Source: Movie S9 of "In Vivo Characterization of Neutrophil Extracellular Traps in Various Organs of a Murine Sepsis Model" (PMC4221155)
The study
The authors use intravital multiphoton microscopy in living, anaesthetised mice made septic with lipopolysaccharide (LPS, 20 mg/kg intraperitoneally) to look for neutrophil extracellular traps (NETs) in several organs and to examine platelets, leukocytes and vessel walls.

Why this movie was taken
It belongs to the part on the microcirculation in severely ill LPS-treated mice. It shows a postcapillary venule of the exteriorised cecum, in a single panel. The mice are EGFP-transgenic (CAG-EGFP), so host cells are green; elsewhere the paper describes leukocytes as large round green cells and platelets as smaller green ones. In this study red marks NET stains (SYTOX Orange or Alexa Fluor 594 antibodies); no red is evident in the two frames checked, and whether a stain was given here is not stated. The printed clock runs from about 11.2 to 27.2 s in the usable frames. Scale bar 20 µm; the field is probably the 106 µm zoomed one.

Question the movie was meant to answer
How do leukocytes, platelets and blood flow behave inside a venule of a severely septic mouse?

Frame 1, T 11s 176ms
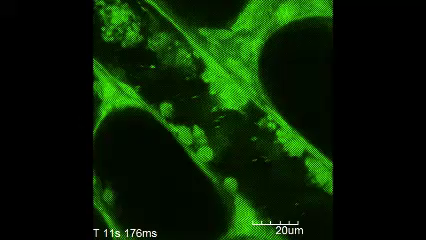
The system is a postcapillary venule of the cecum, about 35-40 µm wide, crossing the field diagonally between EGFP-expressing walls. The large, smooth, dark bodies pressed against it are probably adipocytes, whose lipid would exclude EGFP. Red cells carry little or no EGFP in CAG-EGFP mice, so flowing blood looks dark, and leukocytes and platelets stand out against it. Venules are the usual site of leukocyte recruitment: selectins slow cells into rolling, then integrins arrest them. LPS drives endothelium to display these adhesion molecules and also promotes platelet activation and clotting. The movie asks how these responses share the lumen with flow.

The vessel already looks strongly inflamed. Rounded cells of leukocyte size sit singly and in clusters along both walls, consistent with adhesion, though one frame cannot separate arrest from slow rolling. On one wall a broad, lobed mass reaches roughly a third of the way across, probably packed leukocytes with platelets. Upstream or downstream of it, a granular clump of much smaller units looks like a platelet aggregate. Small streaks in the dark channel are probably platelets swept along during the scan, suggesting that some flow persists past these obstructions. No NET signal is evident, but staining is unconfirmed.

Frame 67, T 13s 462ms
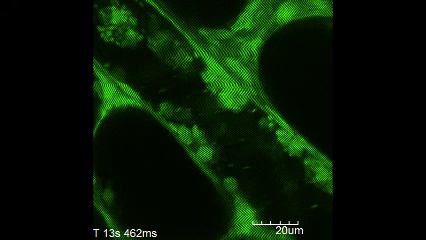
The venule holds its adherent cells in place while blood keeps moving past them. The single rounded leukocytes and wall clusters barely shift over 2.3 s. Even slow rolling at a few micrometres per second would carry them most of a cell diameter, so firm arrest, probably integrin-mediated, is now more likely. The lobed mass also stays put without clear growth. Meanwhile the platelet-sized streaks in the open lumen are replaced from frame to frame, supporting persistent flow through the narrowed channel.

A new cell-sized body appears about midway through the interval beside one of the arrested leukocytes and remains there for at least 0.7 s. It is dim, probably because it lies partly outside the focal plane. It may be a leukocyte captured by that neighbour or by nearby endothelium, but lasting adhesion is not yet shown.

The granular clump holds its position while its small units rearrange slightly, as expected of a loosely packed platelet aggregate anchored out of view.

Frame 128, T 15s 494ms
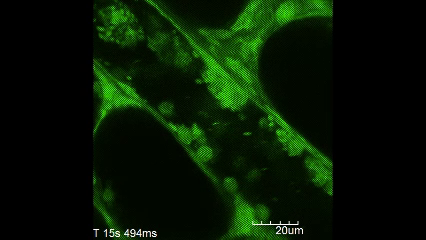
The venule now rolls several leukocytes along past those already held on its walls. From about 14.2 s two dim cell-sized bodies cross the darker part of the lumen step by step. One covers about 15 µm in 1 s; the other averages about 21 µm/s in the next second, with its fastest step near 38 µm/s. Both head along the vessel toward the lobed mass and granular clump, so that is probably the way blood flows. Such stop-start speeds suggest cells repeatedly braked by selectin bonds, perhaps on a wall outside the focal plane, which would also explain their dimness.

The possible capture noted earlier lasted about a second and then failed. Between 13.7 and 14.0 s the dim cell leaves its place, moving about 9 µm to the luminal side of its arrested neighbour. It then creeps past at roughly 8-18 µm/s in the same direction as the others, while the neighbour stays. This fits a leukocyte that tethered and was released back into rolling.

Another rounded cell comes into view against the wall about 15.0 s and has shifted about 6 µm between 15.2 and 15.5 s, so it is not arrested.

The wall clusters, lobed mass and granular clump persist without clear growth, and platelet-sized streaks keep changing, so the obstruction remains partial.

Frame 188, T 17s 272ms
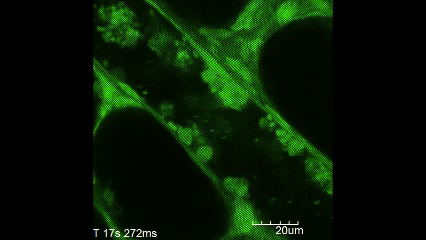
A leukocyte rolls along the venule wall and meets an arrested neighbour. The cell seen against the wall at 15.5 s covers about 14 µm by 17.0 s, roughly 9 µm/s on average but unevenly, between about 4 and 22 µm/s from one view to the next. That is far too fast for crawling and probably slower than free flow, so selectin bonds forming and breaking are the likely brake. On the way its rounded profile becomes a rod with one end at the wall, and the rod's axis swings before the cell comes to rest against its neighbour. A soft or flattened cell tumbling under shear would do this. It stays in contact through 17.3 s, which may be the start of secondary capture, but is too brief to call arrest.

One of the dim cells already rolling in the lumen keeps moving the same way until about 16.5 s at roughly 13 µm/s, perhaps on an out-of-focus wall. The shared direction makes it likely that the lobed mass and granular clump lie downstream. Neither visibly grows, and platelet-sized streaks keep passing.

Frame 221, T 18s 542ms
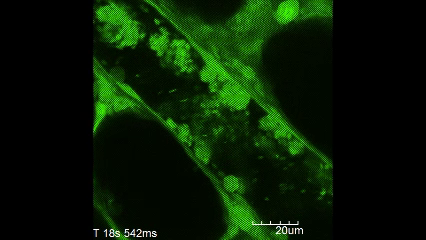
The venule shows more of its platelet load in this interval, mainly because the optical section has probably slipped to another depth. Perivascular tissue, adipocyte outlines and a round cell outside the vessel change along with the luminal contents, which local clotting would not cause. Slow gut movement is a likelier driver than breathing, because the tissue held nearly steady for the first 6 s.

The new depth shows that the obstruction extends further than one plane suggested. Beside the granular clump, two formerly hazy masses sharpen into knobbly aggregates of small units, probably platelets, perhaps holding leukocytes. From about 18.0 s, fine granules also persist between the lobed mass and the opposite wall. They may be platelets on the endothelium above or below the lumen, or slow-moving ones. Real growth cannot be excluded, but the sudden, tissue-wide change argues against it.

Oblique platelet-sized streaks still change in the dark channel, so plasma keeps moving around these masses. The leukocyte that rolled up to its neighbour stays against it from 17.0 s to at least 18.3 s, much longer than passing contact at its earlier speed would allow. It then fades as the section slips, so secondary capture is plausible but its outcome is hidden.

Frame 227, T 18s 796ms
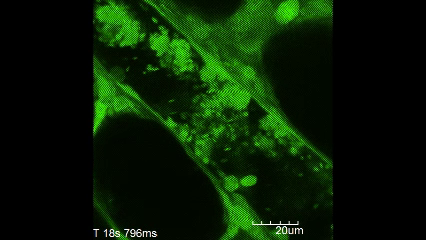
The venule exposes still more of its platelet-rich layer, while a leukocyte comes into contact with a cell already held at the wall. Between the lobed mass and the opposite wall, the faint granules of 0.25 s ago are now a denser mesh of platelet-sized units. Nearby arrested leukocytes lose their smooth profiles at the same moment, and one narrows to a small round cap. A further slip in optical depth therefore explains more of this than sudden clotting, though platelets arriving could add to it. The mesh may coat the endothelium above or below the stream rather than plug the lumen.

The new oval cell, about 7 by 5 µm, sits on the luminal side of the round wall leukocyte. It could be a fresh arrival, or the faded partner of the earlier pair back in focus; one view cannot show capture.

A small cluster of platelet-sized bodies also appears in the open channel near the knobbly aggregates, perhaps a microaggregate carried by flow.

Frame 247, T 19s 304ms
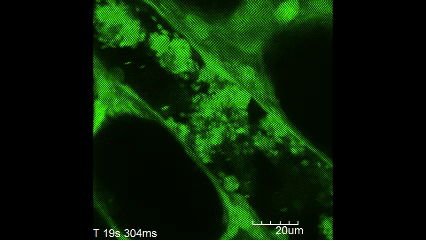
The venule fails to hold the oval leukocyte: within about 0.25 s it is gone from beside its round neighbour, which remains at the wall. A contact this short suggests a cell that was swept on, or left the optical section, before firm adhesion. By 19.05 s a rod-like body about 7 µm long lies at the edge of the platelet mesh, and by 19.3 s it too is gone. It could be a deformed leukocyte or a microaggregate, but nothing links it to the oval cell. Another cell-sized body enters the lumen from the side tentatively judged upstream, so delivery continues.

The mesh is now denser and joins the lobed mass to the opposite wall in this plane. Ring-like, platelet-sized units also sharpen beside the knobbly aggregates. Simultaneous perivascular changes again favour a depth shift, though platelet accumulation may contribute. Changing streaks on both sides suggest blood still passes above or below the mesh, so complete occlusion is not shown.

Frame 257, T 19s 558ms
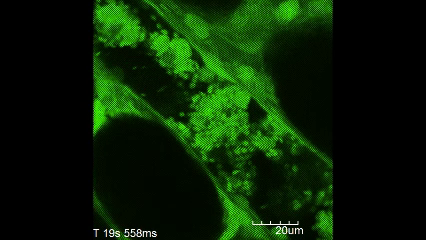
The venule now presents a nearly continuous platelet-rich mass in this section, spanning from the lobed mass to the opposite wall. Within 0.25 s the gaps in the mesh fill almost everywhere at once, rather than from one advancing edge, and fibre-like detail in the perivascular tissue changes too. This still favours a depth slip into tightly packed aggregate over growth in place.

The round wall leukocyte, steady through the earlier contacts, is replaced by a loose cluster of platelet-sized units. It may have left the plane, exposing platelets above or below it, or detached; one view cannot tell.

On the tentatively upstream side, several bodies of 3-4 µm appear near a larger knobbly mass at the field edge. They are big for single mouse platelets, so probably microaggregates or defocused platelets, either arriving or newly in focus.

Fine streaks on both sides of the mass have changed again, so some flow probably persists and full occlusion remains unproven.

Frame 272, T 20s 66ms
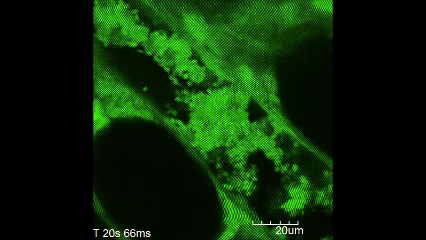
The venule appears to receive a large aggregate from the tentatively upstream side. The knobbly mass at the field edge extends farther into view by 19.8 s. By 20.1 s that edge is largely dark, and a compact, knobbly mass of similar size lies about 12 µm farther inside the lumen. Perivascular landmarks change little over this last step, so passage of a platelet-rich embolus, possibly carrying leukocytes, is more likely here than a depth slip. If it is the same mass, it moved at roughly 45-50 µm/s; one view cannot show whether it has lodged.

Several 3 µm bodies in front of it hold position between 19.8 and 20.1 s and now line up with the edge of the central mass, suggesting that the aggregate retains arriving platelets. The central mass itself looks denser, but perivascular changes before 19.8 s leave depth as part of the cause.

On the far side, streaks give way to a single round, platelet-sized spot. Flow may be slowing there, but so few particles cannot establish stasis.

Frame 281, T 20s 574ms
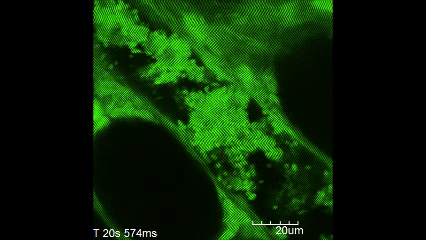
The venule does not keep the incoming aggregate where it appeared. Within 0.25 s the compact knobbly mass is gone, leaving scattered platelet-sized bodies and a faint granular haze. The vessel wall and outside tissue level with it hardly change, so the mass more likely moved on or broke up than drifted out of focus. It had not lodged at that spot. Beside the central mass, a pair of the small bodies seen at 20.1 s keeps its place through 20.6 s while others nearby are lost, so retention there is selective.

On the tentatively downstream side, ring-like platelets sit along the wall at 20.3 s but are gone by 20.6 s, suggesting weak or passing attachment. The wall-bound aggregate there now reaches 8-10 µm farther into the channel, with a ragged, drawn-out edge as expected of material moving during the scan. The surrounding tissue stays still, so this is not a depth change. Part of the aggregate may be bending or peeling off under shear, or an embolus may be passing it, perhaps even the incoming mass carried over or under the central one; nothing links the two views.

The central mass persists, with its triangular gap still open. The changing particles beyond it argue against stasis.

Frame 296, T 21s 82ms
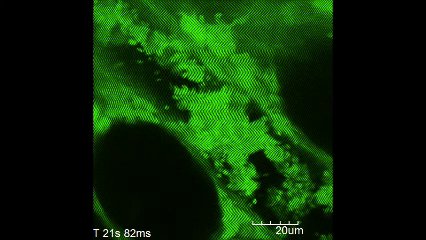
The venule loses the loose extension of its downstream aggregate, while a slip in depth exposes a loose platelet field on the tentatively upstream side. By 20.8 s the ragged tongue is gone, leaving a cleaner edge and a few small, streaked bodies in the reopened channel. The tissue beside it barely changes over this step, so shear probably carried off a weakly attached piece, or a passing embolus cleared. The wall-bound core stays, implying stronger adhesion there.

Upstream, the granular haze becomes a loose field of platelet-sized units in the same step. The outside tissue level with that field shifts at the same moment, and the tissue farther across follows by 21.1 s, as if the section slipped deeper partway through the scan. The field was therefore probably already there, not gathered within 0.25 s. It keeps its place between 20.8 and 21.1 s. At the 45-50 µm/s suggested for the earlier mass, it would have moved about 12 µm, so its platelets are probably held, or much slowed, behind the central mass.

The broader central mass and hazier triangular gap also follow the depth change and are not reliable signs of growth. Dark clefts along the wall and changing particles downstream leave room for residual flow.

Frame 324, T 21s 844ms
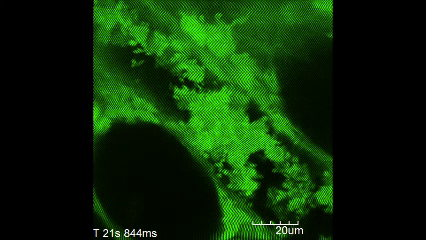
The venule keeps its platelet-rich obstruction in place while small particles continue to pass on the tentatively downstream side. The loose upstream field has now stayed put for about 1 s, far longer than freely moving material should, which strengthens the case that its platelets are held, probably by adhesive bridges such as fibrinogen or VWF. Its margin still reshapes by a few micrometres, so this layer looks deformable and less tightly packed than the central mass.

The central mass keeps its outline while the adipocyte border barely moves, so no rapid growth is evident at this depth. The dark cleft between it and the upstream field also stays open, probably holding plasma and red cells. A platelet-sized body there at 21.1 s is gone by 21.3 s.

Downstream, single platelets change position or are replaced in every view. By 21.8 s a few angular bodies cluster beside the wall-bound aggregate, either a passing microaggregate or a fragment shed from it. Some movement clearly persists, but its direction remains unproven.

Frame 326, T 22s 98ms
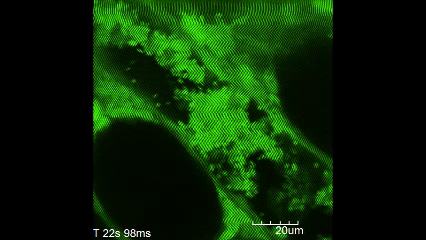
The venule loses most of the visible loose platelet field on the tentatively upstream side, while the central mass stays. Within 0.25 s that field thins to a dim haze with a few platelet-sized units, yet a larger cell-sized body beside it, at the field edge, persists. Platelets may have been released by shear, but the adipocyte borders and perivascular fibres sharpen or shift in the same step, and gaps open along the edges of the central mass as well. A depth slip therefore probably explains much of the loss. The roughly 1 s of retention I described still stands, but how firmly those platelets were held is now uncertain.

The core of the central mass and its triangular gap persist, consistent with a more tightly packed aggregate.

Downstream, the angular cluster has left its spot beside the wall-bound aggregate, and several single, platelet-sized bodies now lie scattered toward the opposite wall. The cluster may have been swept on or broken up. This turnover again argues against stasis there, though single views give no direction.

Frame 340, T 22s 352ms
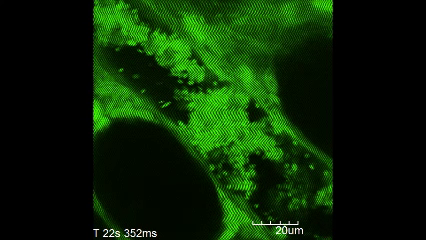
The venule keeps its aggregates anchored while single platelets continue to turn over in the narrowed lumen. On the tentatively downstream side, the isolated platelets seen 0.25 s ago have all left their spots and others lie elsewhere. Near the opposite wall, a pair of oblique streaks, together about 5 µm long, has appeared, as expected of platelets or a microaggregate crossing during the scan. Plasma and red cells are therefore probably still moving there, though direction remains unproven.

In the cleft between the wall-bound aggregate and the central mass, two platelet-sized units hold position while another appears between them. Held beside passing platelets is what adhesion at an aggregate's margin should look like, but a slight tissue shift may also have brought the newcomer into focus.

Upstream, the haze does not thin further. Several units and the cell-sized body stay put while others are replaced, so part of that layer probably remains tethered. The central mass and its triangular gap show no clear growth.

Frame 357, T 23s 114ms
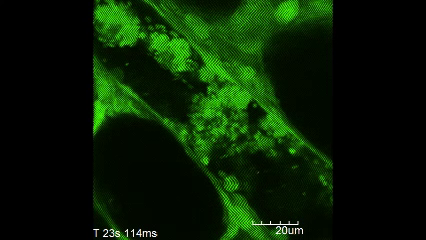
The venule brings its inner structure back into view as the tissue shifts, showing that the obstruction varies with depth. Little changes until 22.6 s; then by 22.9 s the central mass changes from a nearly solid block to a mesh of platelet-sized units with dark gaps. Perivascular fibres change in the same step, so this is probably a return toward the earlier depth rather than aggregate dissolving. The excursion lasted about 5 s, which suits slow gut movement better than breathing.

A round, roughly 6 µm leukocyte reappears on the wall beside the adipocyte, apparently where one vanished at 19.6 s. It is probably the same cell, still arrested, so the loss I left open was most likely defocus rather than detachment.

The tentatively upstream lumen is now mostly dark with a few faint, changing particles, leaving room for flow beside the densest platelet layer. Downstream, the wall-bound aggregate resolves into two knobbly lobes with ring-like platelets along the wall, and its core remains anchored.

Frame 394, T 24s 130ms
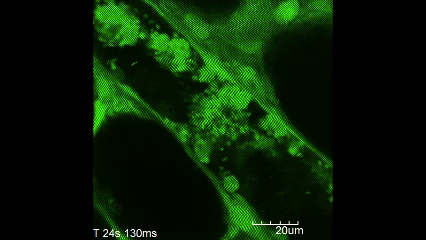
The venule holds its leukocytes and aggregate cores steady while platelets turn over around them. The round leukocyte beside the adipocyte stays put for the whole second and its outline sharpens, strengthening the case for firm arrest. Just along that wall, a hazy area resolves into an oval body, probably another adherent leukocyte returning to focus as the tissue settles, not a new recruit.

The central mass keeps its mesh and triangular gap. A platelet-sized body lingers in that gap or is replaced until about 23.9 s, then disappears, suggesting a sheltered pocket with slow exchange. The mass's fringe on the tentatively upstream side rearranges and becomes hazier, perhaps from looser attachment or slight defocus.

Downstream, ring-like platelets between the knobbly lobes and wall shift from a curved chain to scattered units. They are probably weakly tethered or moving slowly through a narrow side channel. In the wider lumen streaks change in every view, so flow probably persists around obstructions that show no clear growth.

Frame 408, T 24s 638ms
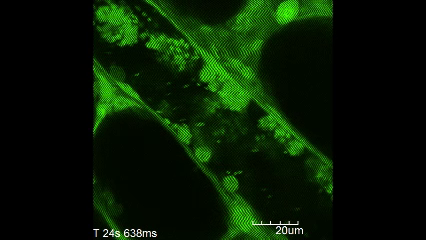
The venule shows again that its lumen is largely open at this depth, with the platelet mesh lying mostly above or below the stream. By 24.4 s the mesh fades to a haze while perivascular tissue and adipocyte borders sharpen, so the section has probably slipped back toward its starting depth. Lysis or washout of so much aggregate in 0.25 s is unlikely.

The lobed mass returns as a smooth-edged body with cell-sized lobes, reaching roughly a third of the way across as it did at 11 s. Leukocytes therefore probably form much of it, and it has not clearly grown. The hazy oval cell resolves into a round leukocyte between two others along the adipocyte wall, supporting firm arrest.

By 24.6 s many platelet-sized streaks cross the reopened channel, so flow probably continues beneath or over the mesh. On the downstream stretch of wall, a dim leukocyte-sized body occupies the site where one lay at 11 s and through 19 s, so it is probably the same cell, firmly arrested and only hidden while the section was deeper. The granular clump resolves into separate platelet-sized units.

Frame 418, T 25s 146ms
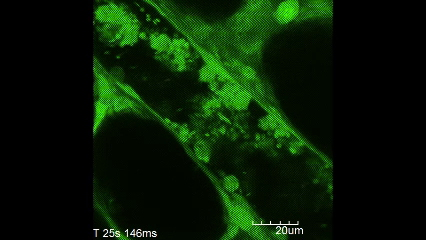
The venule brings its platelet mesh back into view while its anchored cells stay in place. Between 24.6 and 25.1 s, platelet-sized units sharpen in two steps from the lobed mass to the opposite wall. Perivascular fibres and the adipocyte border shift with them, so another depth slip explains this better than half a second of clotting. The repeated return of the mesh suggests a standing layer above or below the stream.

Within it, a thin body about 6 µm long appears by 24.9 s and keeps its place and angle at 25.1 s, so it is held, not passing. It may be a stretched platelet, a row of platelets or the edge of a leukocyte.

Downstream, the dim leukocyte keeps the wall site it has occupied whenever this depth was in view since 11 s, as expected of firm arrest. The granular clump sharpens into rounded lobes, perhaps leukocytes coated with platelets. Fewer streaks cross the channel, but they still change, so some flow probably persists.

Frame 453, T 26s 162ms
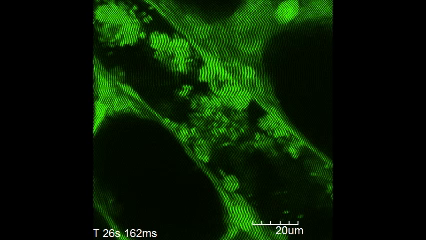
The venule keeps its adherent cells and aggregate cores in place while platelet-rich material makes brief appearances around them. By 25.9 s an elongated body, about 8-9 µm long, lies at the tentatively upstream edge of the mesh; by 26.2 s it is almost gone, while a compact cluster of about 5 µm has appeared in the open channel beyond the mesh. Both are probably microaggregates. If they were the same object, it would have passed over or under the mesh at roughly 130 µm/s, in the direction taken by the rolling leukocytes earlier, but nothing links the two views.

The dim leukocyte on the downstream wall keeps the site it held at 11 s, even as brighter small bodies, probably platelets, lie against it at 25.9 s. The thin body in the mesh holds until about 25.7 s; after that, coarser scan distortion blurs fine detail, so its fate and any mesh rearrangement cannot be judged.

Ring-like platelets along the opposite wall shift slightly yet remain as a group, suggesting loose tethering or slow side flow.

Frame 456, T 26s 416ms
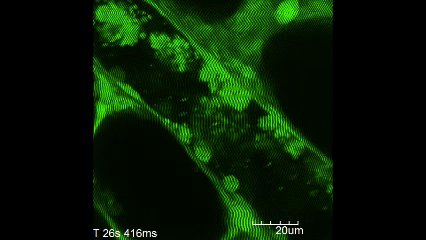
The venule again shows a mostly open lumen at this depth, with its leukocytes still anchored along the walls. Within 0.25 s the platelet mesh fades to haze while the lobed mass regains a defined lower edge and the adipocyte border and perivascular tissue shift. As at 24.4 s, a depth slip explains this better than washout. Breathing is an unlikely driver, since the tissue held still for the first 6 s; slow gut movement fits better.

The leukocytes along the adipocyte wall keep their places; one emerges from the mesh as a clear rounded cell. A dim round body still lies by the downstream wall at the site it held at 11 s, consistent with long-lasting arrest.

The compact microaggregate has left its spot, with only a few platelet-sized bodies nearby; it may have passed, broken up or gone out of focus. Scattered platelets now appear on both sides of the mesh in new positions, so blood probably still moves past it.

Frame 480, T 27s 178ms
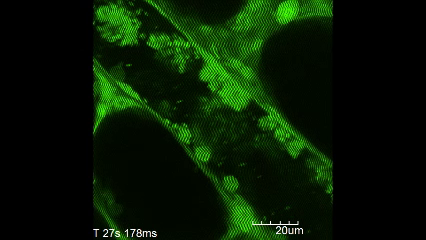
The venule ends the sequence partly obstructed but still perfused at this depth, with its leukocytes anchored. The platelet mesh fades further while the lobed mass keeps its outline, reaching about a third of the way across as at 11 s, so these 16 s show no clear net growth.

Platelets still turn over in the open channel. On the tentatively downstream side, a streak about 7 µm long appears at 26.9 s and is gone by 27.2 s, probably platelets or a microaggregate crossing during the scan. Other platelet-sized bodies change place in every view.

The dim leukocyte on that downstream wall lies where it did at 11 s, so it has probably been arrested throughout. On the same wall, nearer the mesh, a faint cell-sized body becomes clearer by 26.7 s and stays for 0.5 s. It sits within about 1-2 µm of the single leukocyte that was clear there from 11 to 17 s, so it is probably that cell, still adherent but partly out of focus, rather than a new recruit.

Fewer ring-like platelets remain along the opposite wall, which could reflect release or defocus. No NET signal is evident, but without confirmed staining this does not exclude NETs.

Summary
In this septic cecal venule, probable leukocyte adhesion and platelet aggregation narrow a lumen that still carries particles. From 11.2 s, rounded leukocytes sat on both walls, beside a lobed, probably leukocyte-rich mass filling about a third of the width. Adhesion was selective: between 13.7 and 17 s at least four leukocytes moved along the vessel the same way at average speeds of roughly 9-21 µm/s, consistent with rolling. One had first paused for about a second beside an arrested cell; another ended against a neighbour at 17 s and stayed for over a second. From 18 s a platelet-rich mesh appeared, looking almost continuous across the vessel by 19.6-22 s. It faded at 24.4 s, returned at 25.1 s and faded again by 26.4 s, each time with the surrounding tissue, so changing depth probably explains most of this. Around 20 s a large aggregate appeared while the tissue held still, then moved on or broke up. At 27.2 s the lobed mass had not clearly grown and several leukocytes kept their places. One that was conspicuous at 11.2 s had a faint counterpart at the same site, probably the same cell out of focus.

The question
The movie answers this partly. Leukocytes mostly adhere: one round cell beside the adipocyte occupies the same site at 11.2, 18.8, 24.1 and 27.2 s, and a dimmer one farther along that wall keeps its place over the same 16 s. Others roll, pause and roll on. Platelets both pass singly and gather in aggregates and mesh (18.8 and 21.1 s). Changing streaks at 11.2, 24.1 and 27.2 s support continued flow, and the shared direction of the rolling cells places the lobed mass and granular clump downstream of the open lumen. Whenever the same tissue depth returned, as at 19.3 and 23.1 s, the mesh was about equally dense, so it shows no net growth over those seconds. Bulk flow speed, full occlusion and slower clot growth remain unresolved. NETs cannot be judged without confirmed staining, and no healthy venule is shown for comparison.

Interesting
1. The platelet mesh may line one face of the venule while blood passes beside it, making single sections look occluded. I am fairly confident that it is a standing layer, because it returns at similar density with the same tissue depth, and moderately confident that blood passes it. Fast z-stacks with anti-CD41, fibrin and VWF labels plus a plasma dye would separate a wall layer from a plug.

2. The venule may shed or pass emboli: a compact mass moved about 12 µm by 20.1 s, if it was one object, and was gone by 20.3 s, with the tissue beside it still. A ragged mass then crossed the downstream channel at 20.6 s. Such pieces could seed downstream organs. I am moderately confident that material moved; whether the two were one embolus is unknown. Line scans or faster imaging, with labelled platelets and leukocytes, could track them; blocking αIIbβ3 would test platelet bridging.

3. The moving leukocyte became rod-like and swung about its wall contact before meeting its neighbour (15.5-17.3 s). It may have deformed or tethered under shear. Confidence is low, since scan distortion and tilt also change shape. Fast volumetric imaging with Ly6G labelling, and P-selectin or PSGL-1 blockade, would test this.

